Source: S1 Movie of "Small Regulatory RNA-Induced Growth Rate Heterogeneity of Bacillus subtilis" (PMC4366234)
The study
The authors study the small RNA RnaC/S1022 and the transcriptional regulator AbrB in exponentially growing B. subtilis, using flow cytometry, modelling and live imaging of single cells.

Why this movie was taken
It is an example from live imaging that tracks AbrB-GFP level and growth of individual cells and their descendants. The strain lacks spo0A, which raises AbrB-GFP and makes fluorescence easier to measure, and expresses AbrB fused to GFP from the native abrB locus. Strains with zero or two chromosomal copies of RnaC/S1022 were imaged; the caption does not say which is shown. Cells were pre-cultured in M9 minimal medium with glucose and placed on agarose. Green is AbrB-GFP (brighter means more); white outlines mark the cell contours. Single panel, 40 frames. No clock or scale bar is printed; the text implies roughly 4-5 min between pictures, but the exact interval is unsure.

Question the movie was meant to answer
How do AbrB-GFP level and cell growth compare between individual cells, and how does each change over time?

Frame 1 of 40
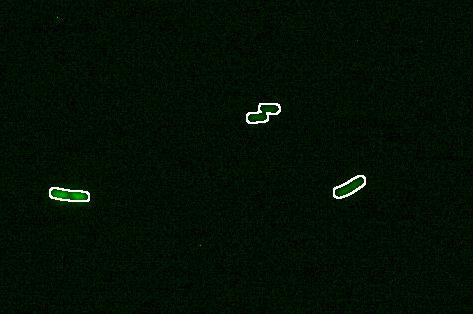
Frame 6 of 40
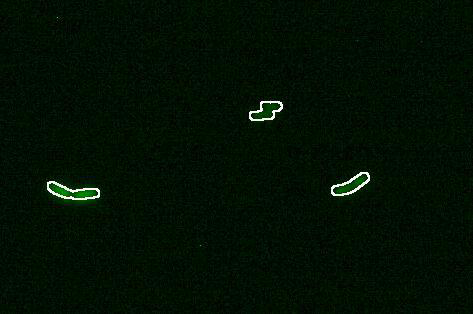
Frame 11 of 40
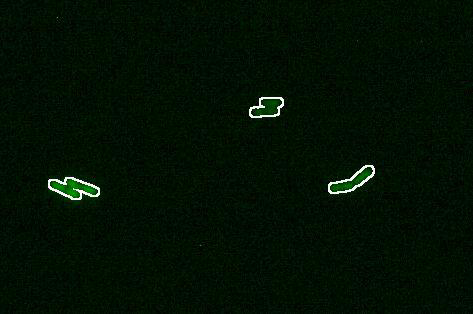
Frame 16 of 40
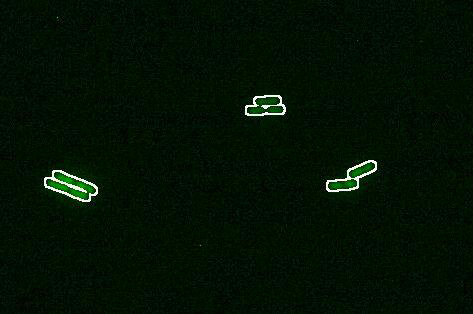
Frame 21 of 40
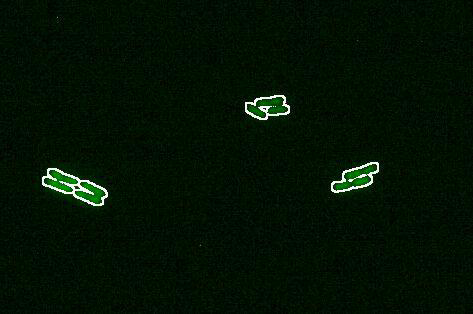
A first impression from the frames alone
Total AbrB-GFP per family multiplies by a similar factor despite unequal growth. Combining length and brightness estimates from the notes, the rich family has about ten times the length at a flat level, the intermediate about six times at a doubled level, and the dim about five times at a little over double. Total AbrB-GFP therefore grows roughly ten- to twelvefold in all three. Inference: the proportional rate of AbrB accumulation may be nearly common, while elongation is what differs. The poorer cells' rising concentration would then come from weak dilution rather than a special burst of AbrB synthesis. The estimates are approximate and the display scaling is unknown.

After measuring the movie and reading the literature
Similar AbrB gains, but not merely less dilution
In one movie, three bacterial families each gained roughly 7 to 12 times as much of the protein AbrB over 200 minutes, but at differing rates along the way, and 2 of 2 initially poor families must have raised their production per cell length rather than only diluting the protein less.

Limits first: one movie, three families, no raw data, and no other movie to repeat it in. The first reader proposed that total AbrB-GFP rises ten- to twelvefold in every family, so accumulation is proportionally common and the poorer cells brighten only because they dilute less. The endpoint similarity is partly there. The dilution reading fails.

Total green rose 7-8 times in the rich family, 9.5-11.6 in the intermediate and about 11 in the dim, while contoured area rose 7.1, 4.8 and 4.3 times. The authors' own curves (S9 Fig) give 9.5 and 10.8 for the first two. Totals are thus closer than lengths. How close depends on the display offset: intermediate and dim reach 14 and 15 if 20 units are removed, but 9.4 and 8.9 if 10 are added, which is the direction the published levels suggest.

The rate is not constant in 2 of 3 families. By thirds, the dim family goes 0.33, 1.01, 0.77 per hour and the rich one 0.44, 0.73, 0.63; only the intermediate is steady near 0.7. Dim and intermediate totals diverge and then re-converge, so where the movie stops helps the match.

The reading also has a gap in logic: a steady proportional rate with a doubling concentration requires doubled production per unit length. I tested this by holding early production fixed and applying the observed growth, across 48 combinations of length proxy, offset, gamma and window. The predicted end level fell short in 48 of 48 for both initially poor families, at 0.43-0.78 of observed in the intermediate and 0.08-0.40 in the dim. So 2 of 2 poor families raised production per length; this is calculated from display values. Several results narrowed my account. The rich family's rise depends on the length proxy, so I do not claim it. The dim family's rise could be 4- or 20-fold. Zero dilution would suffice for the dim family in 6 of 48 settings, and for the intermediate in all 48, although both did grow. The dim family's halo fraction peaks around frames 11-15, so a local focus change is not excluded.

Why production rose is untested. The paper suggests less RnaC/S1022 on agarose. Its Figs 4B and 5C make this, or relieved autorepression, plausible, and general recovery is another candidate. The paper already plots the level rise and growth for two families, and separating production from dilution is established (PMC4750204; PMC6192656). What is left as new is one unplotted family with a late surge, seen once.

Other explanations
1. Weak dilution with unchanged synthesis (first reader): for, R and M elongate more slowly over the movie; against, prediction falls short in 48 of 48 settings in both. 0.07 as sole cause; slow growth still helps the concentration rise.
2. A truly common, constant proportional accumulation rate: for, S9 totals for L and R are 0.74 and 0.79 per h; against, 2 of 3 families change rate strongly (M 0.33 to 1.01 to 0.77; L 0.44 to 0.73). 0.15.
3. Display offset, gamma or packing sets how close the three factors are: offset and gamma move R and M strongly and packed L is under-counted by area; but the display is near linear with the published level. 0.4 for the closeness; 0.05 for the rise itself.
4. Focus or bleaching: L flat; interior p90/median falls slowly and alike in R (1.46 to 1.28) and M (1.47 to 1.34). Against me, M's halo fraction goes 0.20 to 0.42 (frames 11-15) and back to 0.17; contours merge there, but a focus change local to M is not excluded. 0.1.
5. GFP maturation or lag after transfer shaping M's first hour: no test possible. 0.3 for some contribution.

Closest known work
Nearest: PMC4366234 (opened): same movie, same level and length curves for L and R, and an explanation that already implies more synthesis. Left as new: the totals and synthesis per length (a recalculation) and the time course of one unplotted family, M.
PMC4750204 (opened, passages): production rate from the time derivative of total fluorescence, separated from dilution; notes that comparatively weak dilution raises concentration early in the cell cycle. Same method idea; different reporter and time scale.
PMC6192656 (opened, passages): concentration change = synthesis - growth x concentration, synthesis coupled to growth; steady-state theory, not AbrB.
PMC9160880 (not opened, search abstract): AbrB expression restores growth of a genome-reduced strain.
No paper found reporting a common AbrB accumulation rate across families (searches 13-16, 20; titles and abstracts of open papers only).

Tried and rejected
Withdrawn after the robustness run: that zero dilution could not explain M (fails in 6 of 48 settings); that synthesis per length rose in all three families (L proxy-dependent); a fixed fivefold value for M (range 3.7-23). Area as sole length proxy rejected for packed L (7.1-fold against about 9-fold S9 length by the same averaging). Saturation and exactly repeated frames checked, none found. Edge values of the smoothed derivatives in a check are not used. Per-cell tracking not attempted because contours merge.

